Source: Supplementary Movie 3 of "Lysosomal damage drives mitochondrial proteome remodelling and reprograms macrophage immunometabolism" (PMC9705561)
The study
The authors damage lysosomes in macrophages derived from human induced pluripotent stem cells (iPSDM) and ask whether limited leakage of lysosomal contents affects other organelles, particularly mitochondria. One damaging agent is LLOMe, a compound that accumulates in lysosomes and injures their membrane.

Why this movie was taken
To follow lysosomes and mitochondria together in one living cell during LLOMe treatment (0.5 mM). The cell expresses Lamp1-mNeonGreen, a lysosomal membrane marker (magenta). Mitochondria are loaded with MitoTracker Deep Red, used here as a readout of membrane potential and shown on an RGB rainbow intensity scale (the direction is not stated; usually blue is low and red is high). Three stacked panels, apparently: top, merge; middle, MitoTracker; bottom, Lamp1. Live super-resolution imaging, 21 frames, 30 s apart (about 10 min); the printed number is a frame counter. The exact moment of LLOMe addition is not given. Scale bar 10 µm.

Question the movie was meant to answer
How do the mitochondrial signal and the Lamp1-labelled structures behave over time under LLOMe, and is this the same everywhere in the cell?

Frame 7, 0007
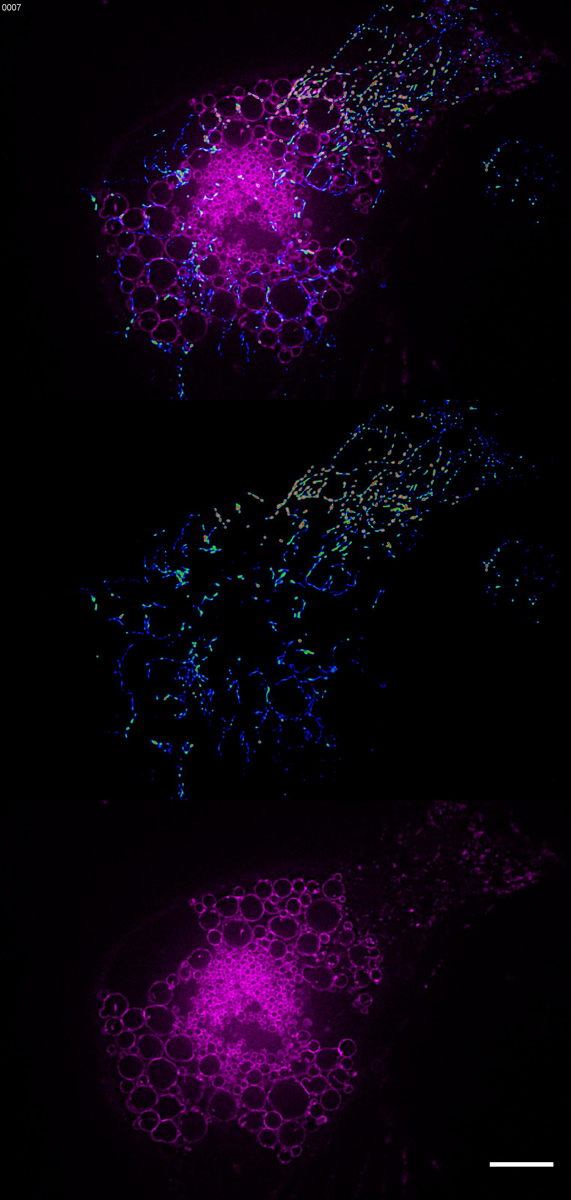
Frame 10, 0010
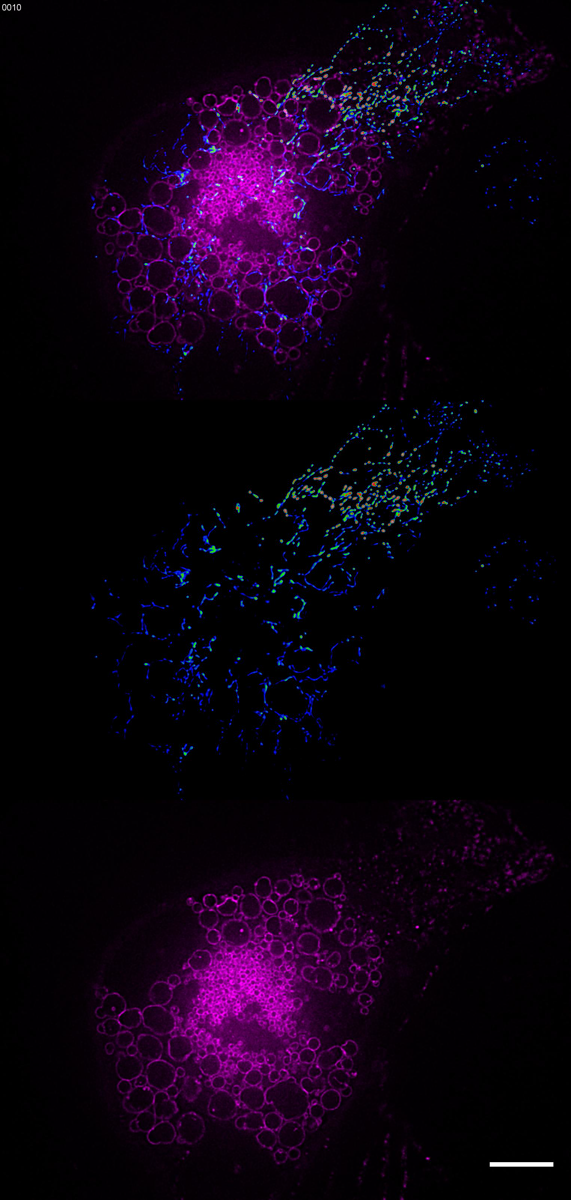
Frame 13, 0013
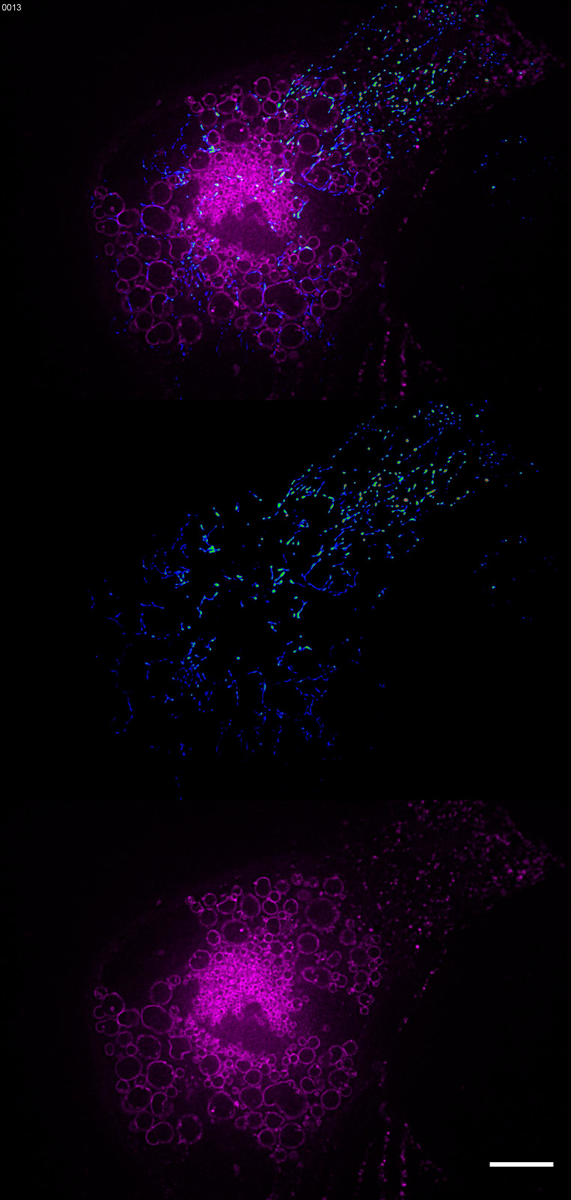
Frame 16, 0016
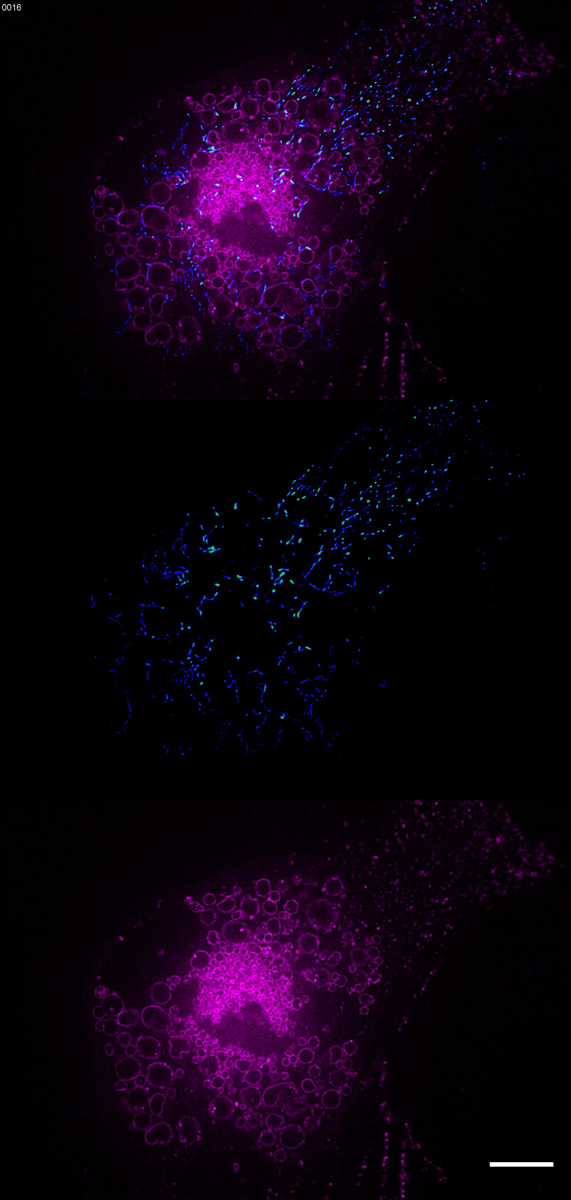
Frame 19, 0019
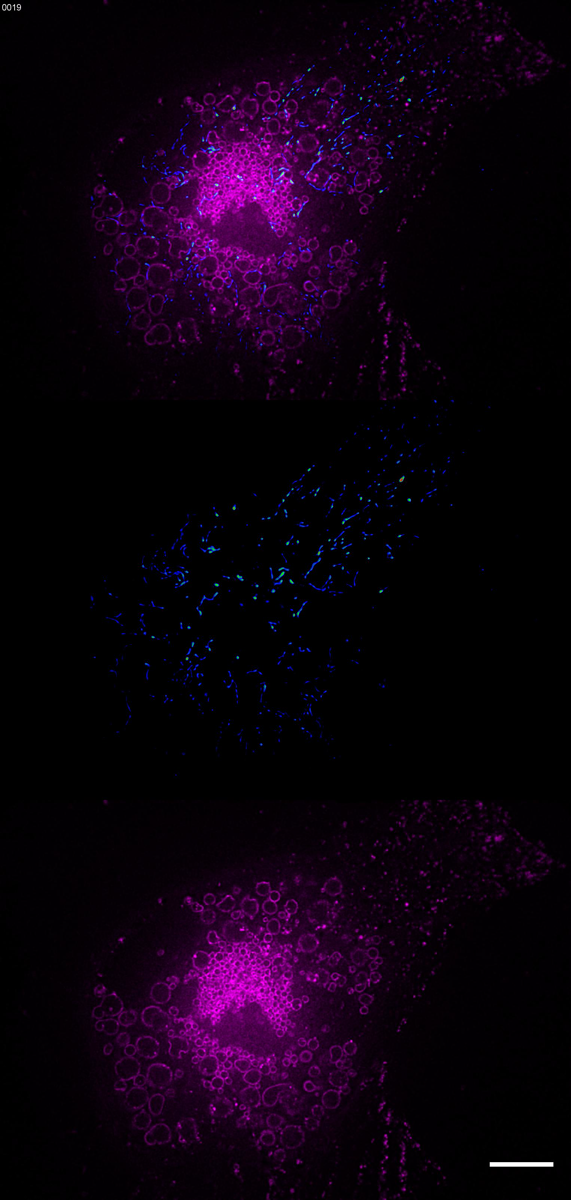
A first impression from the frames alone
Tense round vacuoles fold inward: round, notched, bean-shaped, then a hooked rim. Seen: the largest lower vacuole is round to about frame 9, notched at frame 10, bean-shaped by frames 12-13, and a hooked rim beside a granular patch from about frame 16. Several neighbours become lobed or heart-shaped without visible fusion or an obvious break early on. Known: a closed membrane folds inward when its area becomes too large for its volume. Inference: the vacuoles lose osmotic volume through limited leaks, or gain membrane through repair-related lipid delivery, while the Lamp1 envelope persists. Vacuole shape could then be a single-organelle readout of sublethal leakage.

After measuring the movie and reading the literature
Damaged giant lysosomes shrink; some fold inward
In one macrophage treated with a lysosome-damaging compound, the optical sections of most tracked giant lysosomes became smaller, and at least four, including the largest, changed from round to bean-shaped, which suggests but does not prove that they lost fluid.

Limits first: this is one cell, seen in one optical section, with no leak tracer, no galectin-3 and no matched untreated movie. Movies 4 and 5 are crops of the same cell, so there is no independent repeat.

The folding itself is real. The largest lower Lamp1 vacuole is a smooth ring about 6 µm across in frame 1, essentially round to frame 7, pinched at frame 8, notched by frames 9-10 and an open bean by frames 11-13. Its lower-right edge widens, blurs and becomes a granular patch inside the old footprint; a concave inner rim appears last, and by frame 21 the section is a closed kidney. At least three other vacuoles fold at different times. Lateral drift is nil from frame 4, and focus change cannot turn a sphere's section into a hook.

Most tracked vacuoles also shrink in section. Among 42, median area relative to frame 3 is 0.82 at frame 10, 0.72 at frame 14 and 0.57 at frame 21; about three quarters had lost at least 17% by frame 14. Contour tracking finds 6 of 42 clearly non-convex at frame 12 and at most 14 at frame 21, with perimeter 0.80 against 0.76 for unchanged shape. But that method favours round outlines. Hole segmentation gives more irregular shapes, already at frame 4, and longer outlines at frame 10, so the folded fraction and the question of membrane gain remain open.

My reading, at about 55%, is fluid loss with buckling of those vacuoles that keep excess membrane, partly out of plane. One measurement goes against it: the largest vacuole's section at notching was no smaller than in frame 1; it had fallen only from its frames 2-4 maximum. That maximum may be LLOMe swelling, a known effect, or the abrupt image change at frames 1-2. Failure of one lobe with closure of the remainder, and sinking through the focal plane, are not excluded.

Supplementary Fig. 6c shows a few Lamp1 vacuoles round at 600 s, an informal control because its legend does not mention LLOMe. The authors display the folding in Fig. 4l, but the passages read do not discuss it. Its 90-270 s labels fit 10 s per frame, as in Methods, not the stated 30 s.

Collapse of porated vesicles and shrinkage of large vacuoles are known. What remains new is a live round-to-bean sequence in giant lysosomes of one cell; its use as a leak readout is untested.

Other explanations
1. Local membrane failure, with fragmentation of one lobe and closure of the intact remainder (about 20%). For: loose rim ends at frames 11-13, a granular lobe with bright puncta, a much smaller final section (about 7 vs 27 µm²). Against: a faint edge persists round the lobe through frame 13 and there is no sudden collapse. Not excluded.

2. Vacuoles sinking or focus change (about 15% as main cause; likely contributes to shrinkage). For: sections fade to granular discs and vanish, edge strength falls. Against: sectioning a sphere cannot give a bean or hook, and neighbours in the same frame stay round.

3. Indentation by neighbours or mitochondria (about 5%). For: close packing. Against: the concavity of the largest vacuole faces the granular patch, with no turgid neighbour in it.

4. Membrane gain from repair-related lipid delivery (about 5% as main cause). The two perimeter measurements disagree, so it is neither shown nor excluded.

5. Ordinary Lamp1-vacuole behaviour without LLOMe. Against: Supplementary Fig. 6c shows a few Lamp1 vacuoles still round at 600 s. Its legend does not mention LLOMe, so this is an informal control only.

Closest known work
Nearest: PMC10686833 (passages opened; same group). Pores make damaged endolysosomes prone to collapse, and porated giant vesicles collapse unless condensates plug them. Same: collapse after damage, iPSDM, LLOMe. What is left as new: a live round-to-bean sequence in giant Lamp1 vacuoles of one cell; in the passages read, collapse is shown in synthetic vesicles.

PMC12871838 (passages opened; preprint): LLOMe causes lysosomal swelling separable from rupture, and amyloid deforms membrane locally. Differs in direction, scale and cryo-ET method.

PMC9203271 (passages opened): osmotic shrinkage of macrophage macropinosomes facilitates budding. Same: large vacuoles shrink; differs: physiological, undamaged.

PMC8986845 (passages opened): sphingomyelin- and ESCRT-linked inward budding at damaged lysosomes; differs: small intralumenal vesicles, not whole-organelle folding.

PMC9559593 (passages opened): review of lysosomal swelling and condensation.

PMC7224388 (passages opened): after LLOMe, LAMP2 appears in small membrane vesicles; compatible with the puncta here.

PMC12550850 (abstract only): deflated adhered lipid vesicles take non-spherical shapes.

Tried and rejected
Hole segmentation as the sole measure: rejected, since late rims open and 4 of 61 seeds survive to frame 21; its contrary perimeter and solidity values are reported. Contour tracking as a fair count of folding: rejected, as it favours round outlines. Movies 4 and 5 as replicates: rejected, same cell. The frame 1-3 area rise as proof of swelling: rejected, because the image changes abruptly at frames 1-2. Movie 1 as control: rejected, no membrane label. Patch brightness and computed hand-trace statistics: the script returned nothing, so no brightness claim is made. The first tracking script ran out of memory and was rewritten.

